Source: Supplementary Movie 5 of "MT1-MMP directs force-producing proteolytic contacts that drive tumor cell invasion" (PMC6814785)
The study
The authors plate invasive human breast cancer cells (MDA-MB-231) on fibrillar type I collagen and study invadopodia, the actin-based, matrix-degrading structures these cells form where they contact collagen fibres. They film the cells live and test the effect of several drugs.

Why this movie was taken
It is one of a set of drug-addition movies. The cells stably express Tks5-GFP (green), an invadopodial scaffold protein; the paper counts curvilinear green structures associated with collagen fibres as invadopodia. The layer of fluorescently labelled collagen, about 5-10 µm thick, is magenta. Filming starts in medium with the vehicle DMSO; cytochalasin D (0.5 µM), an inhibitor of actin polymerization, is added 15 min after the start, and the label at top right names the condition. Single panel, spinning-disk confocal, one image per min for about 1 h; the clock reads h:min. Scale bar 10 µm.

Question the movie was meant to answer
What do the Tks5-GFP structures and the collagen beneath the cell do before and after cytochalasin D is added, and does anything differ between the two periods?

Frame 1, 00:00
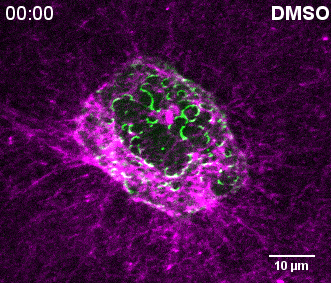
This breast cancer cell is already well engaged with the collagen beneath it, and its invadopodia are assembled before any drug arrives. From other work, Tks5 binds phosphoinositides at the plasma membrane and scaffolds the N-WASP and Arp2/3 machinery that builds branched actin, while the protease MT1-MMP, delivered to the same sites, cleaves collagen. On fibrils these assemblies follow the fibre, so invadopodia appear as arcs and rings rather than dots.

Here Tks5-GFP marks many such curves, several micrometres across, most of them bordering collagen-poor openings under the cell. Along the lower edge of the large central clearing, Tks5 overlaps a dense collagen rim, as expected if invadopodia sit on the fibres bounding each hole. Collagen is concentrated under the cell compared with the surrounding gel, and strands converge on its margin, so the cell has probably pulled matrix inward as well. One frame cannot say whether the openings were cut, pushed apart or both, or whether some fibres simply lie out of focus.

The experiment asks whether this arrangement depends on continuing actin polymerization. Cytochalasin D caps filament barbed ends; if actin growth drives the arcs outward, their movement and the widening of the holes should stop. The DMSO period provides the baseline.

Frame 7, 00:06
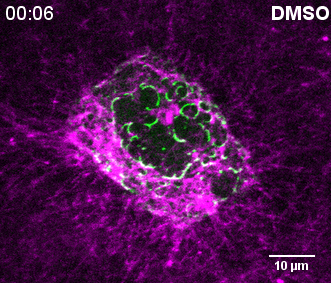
With actin still free to polymerize, the invadopodia travel outward, the collagen openings they border widen, and the whole cell spreads, so this is an active system before any drug. The Tks5 arc beside the central collagen clump advances convex side first by roughly 1.5-2 µm in 6 min, leaving a broader opening behind it. Its lower end increasingly overlaps collagen, as if gathering or meeting fibres. The arc above the clump also bows outward into a rounder curve. The clump itself and a nearby Tks5 spot stay almost in place, so drift of the cell cannot explain this.

Tks5 segments along the lower rim of the large clearing link into a slightly more continuous line, and near the right-hand end of the cell Tks5 shifts from inside a hole to its border as that hole becomes rounder. Branched actin growing against the fibres probably pushes them aside, while MT1-MMP may cut and loosen them; neither is labelled here. The margin moves out on most sides, enlarging the cell's footprint on the collagen by about 10%, so invadopodia widen their openings while the cell is also protruding at its edge.

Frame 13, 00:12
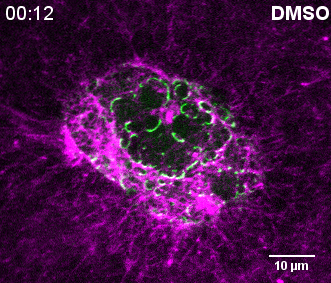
Individual invadopodia keep growing against the collagen at different paces, still in DMSO. The Tks5 arc above the central collagen clump is patchy for part of the interval but ends about 2 µm farther out, around a wider opening. The small arc on the clump's other side lengthens and deepens, moving about 1 µm as its hole rounds out. Between these openings the clump narrows, as if squeezed or trimmed. By contrast, the arc that led the earlier advance now hardly moves, perhaps because it has met stiffer fibres or its local actin growth has slowed.

Toward the cell's right-hand end, the Tks5 arc inside fades as the large clearing gains a wider common border, so neighbouring openings have probably merged. Tks5 on the lower rim stays segmented, with about the same coverage as before, while small Tks5-edged holes become clearer in the collagen just outside it. The upper cell edge pulls in by about 3-4 µm, mostly after 00:08, and collagen concentrates along it, while the left and right edges keep advancing. The cell is therefore shifting its edges as well as spreading, and contractility probably acts alongside the invadopodia.

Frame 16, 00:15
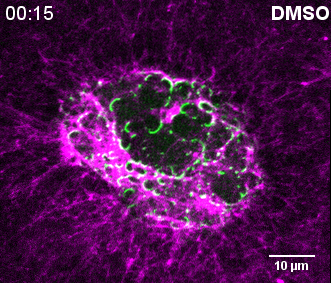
Even without drug, invadopodia are taken apart and rebuilt within minutes while others persist. The Tks5 arc between the hole just beyond the collagen clump and the large clearing breaks in its middle at 00:14 and leaves only spots by 00:15, so the two openings now run together; perhaps its fibre was cut or slipped free, removing the contact that sustained it. Meanwhile the arc above the clump splits into two smaller curves that reach collagen at the upper margin. That margin, drawn inward earlier, now holds its place above the clump, so pushing and contraction probably meet there. The arc on the clump's near side hardly moves.

A Tks5 curve also extends along the right side of the large clearing, separating it from the next opening, so the merger I inferred there earlier was incomplete or reversed.

The DMSO quarter-hour sets a clear baseline: the cell's footprint has grown by nearly 30%, and the lower border of the right-hand opening has advanced by about 1.5-2 µm as that opening enlarged.

The many crisp Tks5 rings in the dense collagen at the left appear mostly in the last minute as focus changes, so they need not be new. The label still reads DMSO.

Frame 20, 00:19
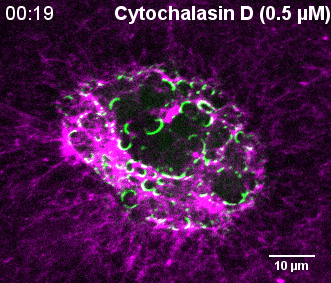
Once cytochalasin D is present, the invadopodia largely stop advancing but stay assembled. The Tks5 arcs on both sides of the central collagen clump remain almost in place and their openings scarcely widen, although similar arcs moved 1.5-2 µm in 6 min during DMSO; the lower border of the right-hand opening also stands still. With barbed ends capped, new actin probably can no longer push fibres outward, while existing actin, membrane and collagen contacts hold the Tks5 scaffold. Tks5 on the stalled arc is even somewhat brighter than in DMSO, so scaffold may be building up where advance has halted, although refocusing around drug addition could contribute. Some arcs had already paused in DMSO, so four minutes is only early evidence.

Tks5 is not frozen. At the lower-left cell edge, an arc and a separate fragment fill out into a nearly closed ring about 4 µm across, broadening by perhaps 1 µm, so not every invadopodium has stopped. By contrast, the curve along the right side of the large clearing brightens briefly, then shortens into fragments. The dense collagen and converging strands remain, with no clear large-scale recoil, so the matrix has not simply sprung back.

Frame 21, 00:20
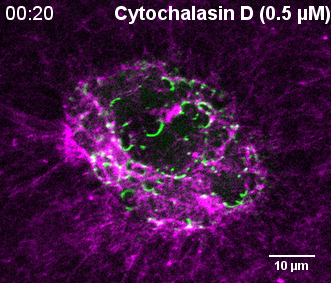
Five minutes into cytochalasin D, the left edge of the cell abruptly gives way, reversing its DMSO advance: it withdraws by about 2-3 µm within roughly one minute. Many Tks5 rings in the dense collagen there vanish with it, so the cell probably lost its grip on those fibres when its cortex and edge were no longer renewed by actin growth. The whole image, including fibres away from the cell, also dims and blurs in this minute, so a focus shift adds to the loss of fine rings and to the dotted look of Tks5 on the lower rim.

The established contacts mostly hold. The arc beside the central collagen clump keeps its curve and place, and the ring at the lower-left edge is still nearly closed. Losses that go beyond general dimming are local: the arc near the left side of the large clearing shrinks to a short fragment, and the curve on the clearing's right side is all but gone. With capped barbed ends, actin that turns over is probably not replaced, so the scaffold loses support unevenly; DMSO arcs also fragmented, so this alone does not separate drug from normal turnover.

The openings do not widen and the clump holds its place, so the withdrawing edge does not visibly drag the central collagen with it.

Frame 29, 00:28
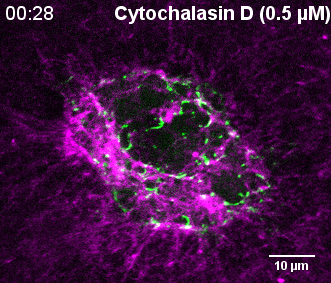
Eight further minutes in cytochalasin D take the invadopodia from stalled to partly collapsing. Long Tks5 curves, over about 3 µm, fall to roughly half their number. The arc beside the central collagen clump stays bright and curved until about 00:24, then thins and flattens, and its outer bend falls back about 1 µm toward the clump, opposite to its DMSO advance. The arc near the upper margin breaks into spots, and the one at the left of the large clearing disappears. With barbed ends capped, filament turnover probably erodes the branched network, so bent fibres or membrane can relax inward and Tks5 loses its support.

Loss is uneven: lower-rim segments, a hook at the lower edge and the arc along the right-hand opening persist. The large clearing does not widen, but the ring at the lower-left edge opens from about 4 to 6 µm by 00:27 as its Tks5 thins. Residual actin growth or tension from the reshaping edge could drive this, so arrest is not complete everywhere.

The cell outline also changes. A faint Tks5 fringe bulges about 3 µm beyond the upper margin by 00:22 and is gone by 00:26, like a bleb over a weakened cortex, and the smooth oval becomes angular as thin extensions appear at its corners. Dense collagen remains, although the clump looks looser.

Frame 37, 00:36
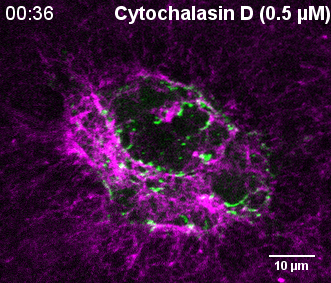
About 20 min into cytochalasin D, the invadopodia reorganize without resuming the general pushing seen in DMSO. The Tks5 arc beside the central collagen clump shortens to a stub against it, whereas the hook at the lower edge is still present. Scattered Tks5 at the right side of the large clearing compacts into a bright clump, and the partly broken arc along the right-hand opening closes up into a smooth line again by about 00:35. The clearing does not clearly widen, and the right-hand opening's lower border does not advance. Tks5 can therefore still gather on collagen contacts, probably through membrane and adaptor binding or residual actin, but this moves those fibres little.

One exception lies at the right-hand margin, where a Tks5-edged pore beside that opening widens from about 2 to 4 µm. It sits where the edge is being drawn into corners, so tension parting the strands is as likely as actin pushing.

The footprint no longer grows overall, but its shape keeps changing: the right-hand margin bulges outward by 1-3 µm, and faint Tks5 spots reach several micrometres beyond it and beyond the upper-left corner. A weakened cortex with surviving anchor points, rather than general spreading, would explain this. The dense collagen stays in place, so lost pushing has not released the remodelled matrix.

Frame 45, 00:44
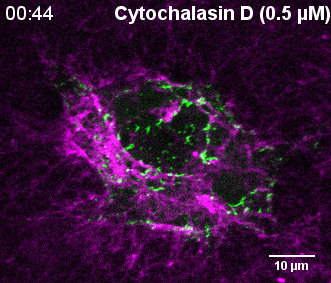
Nearly half an hour into cytochalasin D, Tks5 becomes increasingly dispersed under the cell and the cell draws itself out into thin processes, while the main collagen openings remain almost fixed. Short Tks5 spots and fragments multiply and brighten inside the large clearing, mostly from about 00:39, where little collagen is visible. They may be scaffold left on the ventral membrane or gathered on small actin aggregates, which cytochalasin D induces in other cells [PMC9225350]; a focus shift may also reveal some of them.

Contacts with collagen still remodel. The compact Tks5 clump opens into a branched hook, and a beaded line extends below the arc on the clearing's right side, yet neither visibly moves the matrix. The smooth arc at the right-hand opening holds until about 00:42, then shortens and becomes angular, and the lower-edge hook is lost by about 00:40.

At the periphery, Tks5 spots now line a strand reaching about 10 µm beyond the right-hand margin, and others follow a strand off the upper-left corner. The edge between such points straightens or curves inward, so the cell seems to hang from a few anchored processes. With lamellar actin growth blocked, tension in the remaining cortex or microtubule-supported extension could produce this; neither is labelled. Dense collagen persists.

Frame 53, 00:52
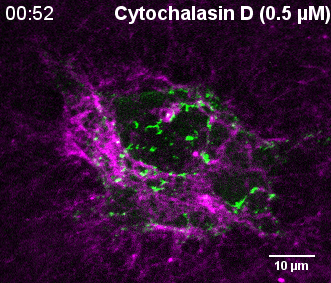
Tks5 is now gathering into fewer, larger aggregates rather than spreading further. Inside the large clearing, the many small spots thin out. Two fragments toward its right side become one dense patch by about 00:50, and short pieces near the central collagen clump give way to a branched strand. This fits capped actin collapsing into foci that carry the scaffold with them, as cytochalasin D causes in other cells [PMC9225350], although actin is not labelled here. Because the bodies persist and coarsen over several minutes, a focus shift alone explains them less well than I allowed at 00:44.

At collagen contacts, the branched hook compacts back into a clump, the beaded line above it fills in around 00:48 and then thins, and Tks5 brightens on the central clump. The shortened arc at the right-hand opening condenses into a thick patch and angled strand. None of this clearly widens an opening or shifts the dense collagen: Tks5 remains mobile and clusters, but without the outward push seen in DMSO.

The cell becomes more star-shaped. Its upper margin draws in by about another 2 µm and turns concave, while the right-hand process gains Tks5 and clearly bridges from the cell body to the collagen strand beyond. Some contractility and adhesion therefore probably survive although actin-driven expansion has stopped.

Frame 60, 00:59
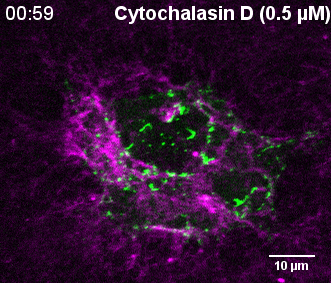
After 44 min in cytochalasin D, the cell still remodels its Tks5 assemblies, but the collagen around them stays put. Inside the large clearing, the dense Tks5 patch loosens and stretches by about 00:54, then reforms by 00:58-00:59 as a bright hook, while the branched strand near the collagen clump shrinks to a short rod. So the coarsening I described at 00:52 was not a one-way collapse. The hook has no obvious fibre beneath it, so curvature alone does not prove collagen contact; membrane shape or residual actin may bend it.

On collagen, the Tks5 strand above the clearing draws back into a compact mass against the clump, and patches along the lower rim thicken, yet neither fibre border shifts clearly. The cell keeps its concave outline and its Tks5-lined right-hand process, with almost the same footprint as half an hour earlier. Collagen looks dimmer, but it dims far from the cell too, so bleaching rather than digestion probably explains that.

Scaffold recruitment thus seems separable from pushing, which probably needs barbed-end growth. Proteases were not directly inhibited, so cutting alone apparently does not widen the main openings, although the drug may also impair MT1-MMP delivery. Without washout, recovery remains untested.

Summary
Invadopodia in this breast cancer cell form arcs and rings on collagen fibres. From other work, Tks5 scaffolds branched-actin assembly there, and MT1-MMP cleaves collagen [PMC7480108]. Actin probably pushes the fibres while proteolysis loosens them.

In DMSO (00:00-00:15), several Tks5 arcs advanced about 1-2 µm in 6 min, convex side first, as the openings behind them widened, and the cell's footprint grew by nearly 30%. Others paused, split or disassembled, and neighbouring openings merged by 00:15.

After cytochalasin D, most arcs were still assembled at 00:19-00:20 but had largely stopped advancing, and the left edge withdrew 2-3 µm at 00:20. By 00:28 long Tks5 curves had become about half as many as just after drug addition, and one had fallen back about 1 µm. Some contacts persisted, such as the arc along the right-hand opening until about 00:42. From about 00:39, Tks5 spots multiplied inside the large clearing, then partly gathered into patches, rods and hooks by 00:52-00:59. Meanwhile the oval cell became star-shaped, with concave edges and a Tks5-lined process reaching about 10 µm beyond the right margin by 00:44. The clump, dense collagen and main openings largely stayed put. Tks5 therefore kept reorganizing, mostly without outward pushing, probably because capped barbed ends could no longer drive fibre movement.

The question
Yes, the two periods differ. In DMSO, Tks5 arcs move outward as collagen openings widen and the cell spreads. In cytochalasin D, both advance and spreading largely stop by 00:19-00:20, before most arcs are lost; the lower border of the right-hand opening advances 1.5-2 µm in 15 min of DMSO but only about 0.5 µm in the next 44 min. By 00:44-00:59, Tks5 is mostly in irregular fragments and aggregates, while the main openings neither clearly widen nor close. Two small openings at the cell edge are exceptions: a ring at the lower left opens to about 6 µm by 00:27, and a pore at the right margin widens to about 4 µm by 00:36-00:40.

For this cell, the movie answers the descriptive question clearly, but the mechanism only partly. In a companion film of an untreated cell, rings keep widening for the whole hour, so arrest is not simply a matter of time; in another, the Arp2/3 inhibitor CK-666 also removes long Tks5 curves. Yet actin, force and cleavage are not measured. Focus changes around drug addition and at 00:20, pauses already seen in DMSO, the absence of a matched DMSO-only hour and the lack of washout limit the conclusion.

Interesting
First, bright Tks5 rods and a hook form inside the large clearing with no obvious fibre (00:52-00:59). Tks5 may be clustering on actin foci, which cytochalasin D causes in other cells [PMC9225350], or on curved membrane. I am moderately sure the structures are real, but unsure of their cause. Imaging F-actin, membrane and a phosphoinositide-binding mutant of Tks5 in z-stacks would test this.

Second, the main openings persist after pushing stops, although one arc recoils by 00:28. The collagen may be cut or plastically rearranged, with only a small elastic part. Persistence is fairly certain; its cause is not. Inhibiting proteases before the openings form, then adding cytochalasin D or removing the cell, would separate these causes, with a cleaved-collagen antibody as a readout.

Third, the cell turns star-shaped in drug while its footprint stays nearly constant, and the few openings that still widen lie at its edge. Residual contractility pulling between anchored processes could reshape both cell and marginal collagen. The shape change is clear; the link is a guess. Adding a myosin II inhibitor together with cytochalasin D, while imaging microtubules and tracking fibre displacement, would test it.

